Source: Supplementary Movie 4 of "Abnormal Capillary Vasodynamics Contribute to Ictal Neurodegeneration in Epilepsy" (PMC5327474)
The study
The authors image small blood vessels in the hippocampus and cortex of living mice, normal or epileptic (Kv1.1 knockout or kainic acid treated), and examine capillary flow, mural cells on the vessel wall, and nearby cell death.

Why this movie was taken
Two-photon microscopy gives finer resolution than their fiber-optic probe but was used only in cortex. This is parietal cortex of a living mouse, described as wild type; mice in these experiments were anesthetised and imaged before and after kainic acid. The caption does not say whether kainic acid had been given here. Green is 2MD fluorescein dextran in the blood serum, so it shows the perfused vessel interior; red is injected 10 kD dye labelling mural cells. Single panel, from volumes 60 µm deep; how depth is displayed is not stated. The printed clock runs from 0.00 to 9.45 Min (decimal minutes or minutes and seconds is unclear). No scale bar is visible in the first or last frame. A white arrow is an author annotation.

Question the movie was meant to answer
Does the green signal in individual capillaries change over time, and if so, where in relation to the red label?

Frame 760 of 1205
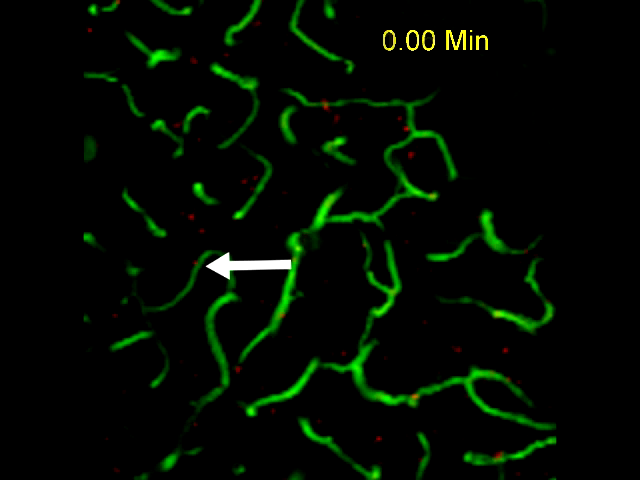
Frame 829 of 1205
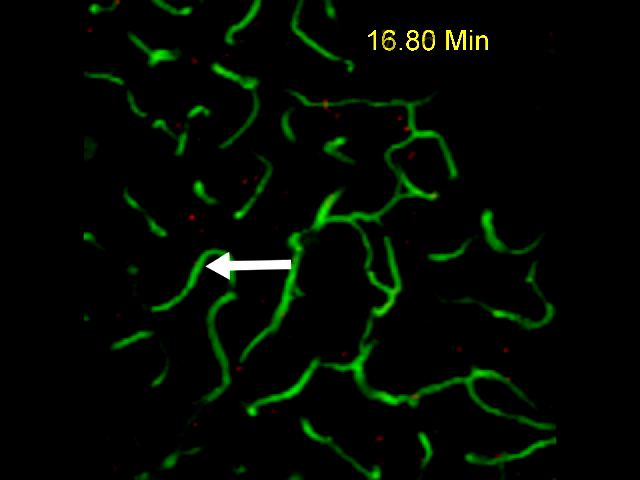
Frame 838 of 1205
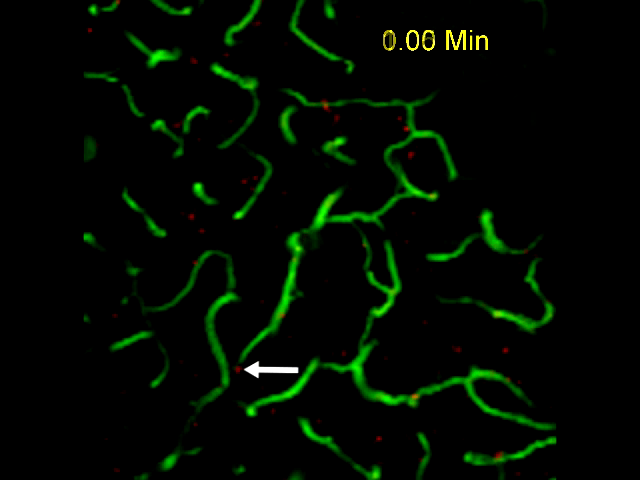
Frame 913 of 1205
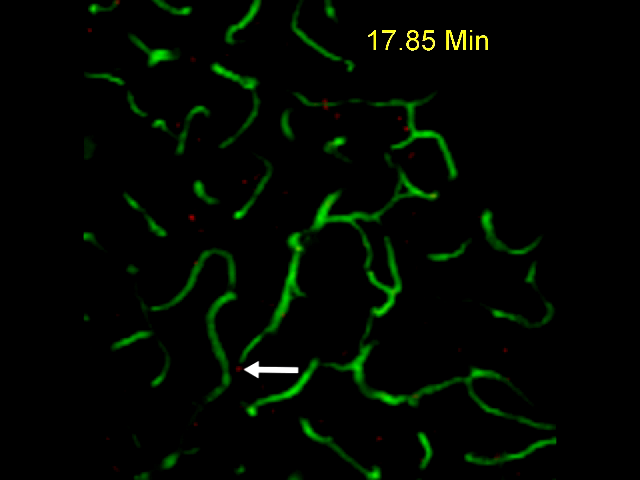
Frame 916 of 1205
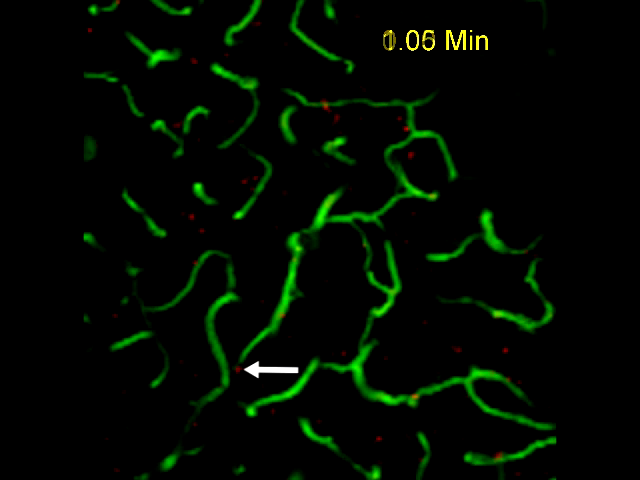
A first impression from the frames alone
A thin plasma bridge beside a stationary mural cell appears and disappears more than once. Seen: faint dextran runs past the spot at 1.05 to 3.15 min, is missing from about 6.30 to 8.40, is back at 9.45, is strongest at 13.65 and does not cross from 14.70 onward. The spot keeps its place and the S-shaped trunk stays filled. Inference: a real link is intermittently plasma-poor, or it repeatedly crosses the edge of the sampled depth. A steadily tightening mural cell does not predict repeated reopening; intermittent contraction or blood cells filling the lumen could. Volumes are 1.05 min apart, so the true rhythm may be faster.

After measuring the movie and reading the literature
Faint capillary link beside mural cell blinks off
In a living mouse cortex, one very faint plasma-filled link between two capillaries, beside a labelled wall cell, disappears from view for about three minutes, comes back, and disappears again; the authors already mark this spot in their figure, and the movie cannot tell wall-cell squeezing from a blood-cell plug or a small local change of depth.

Untested first: without raw z-stacks, labelled blood cells or a calcium signal, this movie cannot say why the link disappears. What can be checked is whether it does.

It does, once with a clear return. Dextran marks plasma, so a dark stretch may be narrowed, packed with cells, or outside the imaged depth. The movie loops 18 volumes, and unblended copies of each were sorted by clock. Across 17 usable volumes the link's brightness rises to 16 at 2.10 min, falls to essentially zero at 6.30-8.40, jumps to 14 at 9.45, peaks at 18 at 13.65 and is gone by 16.80. Only 6 of 17 volumes show it clearly crossing the gap. The signal is dim and the background clipped to zero.

Is it depth? The link's time course is not shared widely: 0.28% of far pixels follow it, against 1.1% for random curves of the same smoothness, and no lateral step accompanies the first loss. But this test had no positive control. Against my preferred reading, the trunk also dims 10-15% near the junction in the first loss, there is slow field-wide drift, a few small distant patches do follow the link, and the second loss coincides with local movement. A small local tilt remains possible.

Is it the mural cell? Not shown. The feeding vessel's last ~30 px dims with the link, wider than the red spot, which suits an emptied segment as well as contraction. The patch search found 20 other cycling clusters: 9 lie at least 20 px from any red spot and only 4 within 10 px. Some also stay low for several volumes, so I withdraw the idea that long absence sets this link apart. Brief stalls are common in mouse cortex, and sampling once per minute cannot separate one long closure from several short ones. Steady tightening alone is disfavoured by the return.

Segments that empty and refill appear in 2 of 4 other movies opened (Movies 2 and 3), in another region and at seconds, and Movie 3's red-adjacent branch did not cycle.

The source already shows this event in pictures: Figure 4S-W arrows the spot at 2.10, 8.40, 13.65 and 16.80 min, which measure open, shut, open, shut. Its text reports spasms with slow onset and fast release, including in untreated animals, but I found no trace of this link. What is left as new is that 17-point trace of one link. Verdict: real in the displayed pixels, already marked, cause unresolved, low novelty.

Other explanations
1. Local depth change, or signal hovering at the display threshold (about 40%). For: very dim link, clipped background, graded taper, trunk dimming 10-15% near the junction, slow drift, movement at 14.70. Against: no field-wide match, no lateral step at the first loss. A local tilt is untested.

2. Blood-cell or leukocyte stall rather than wall contraction (about 30%, inside the preferred 50%). For: cells exclude dextran, and dropouts occur away from red label. Against: most reported stalls last under 8 s, while this spans 3 consecutive volumes with slow onset; several brief stalls could imitate it.

3. Steadily tightening mural cell: disfavoured, because the link returned once.

4. Looping or frame blending as the source of 'more than once': excluded; both losses lie in one 18-volume sequence.

5. Bleaching or global dimming: cannot produce the return.

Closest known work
Nearest opened besides the source: PMC10495839 (passages). Mouse cortical capillaries stall and resume, most stalls under 8 s, and z-stacks see little of each event. Same: intermittent loss and return in single capillaries. Differs: faster sampling, Bessel beam.

PMC5327474 (source, opened): same site arrowed in Fig. 4S-W, with slow-onset, fast-release vasospasm claimed generally. Left as new: only the 17-point trace of this one link.

PMC8962364 (opened, passages): stalling rises after pericyte loss; no reopening link.

Abstracts only: PMC6971292 (precapillary sphincters with bidirectional control, at the arteriole-capillary junction), PMC11537984 (pericyte calcium, tone and stalling), PMC12321763 and PMC8851476 (bridging pericytes and nanotubes, which are cell processes; a dextran signal suggests but does not prove a lumen).

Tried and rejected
The first bridge box was misplaced and its values discarded. The skeleton-bin test merged the bridge with the bright trunk, so its bridge percentile is unused; its near-red versus far variability (CV 0.119 vs 0.097, p=0.03) has non-independent bins and is not relied on. The 9x9 patch search does recover the bridge, one of 21 cycling clusters. I had taken slow decline as distinguishing the bridge (lag-1 0.29 against -0.10 to -0.24), but that compared only 4 chosen patches, and a check includes other clusters that stay low for several volumes; this argument is withdrawn. The far-pixel correlation test has limited power: 17 points, pixels with SD above 4 only, no depth-shift control. The bridge also correlates with the 'upper vessel' box (0.64, detrended 0.74), which overlaps the dimming stretch. Movie 2's plateau at frames about 106-256 is the arrow overlay; only refilling after about frame 300 counts.

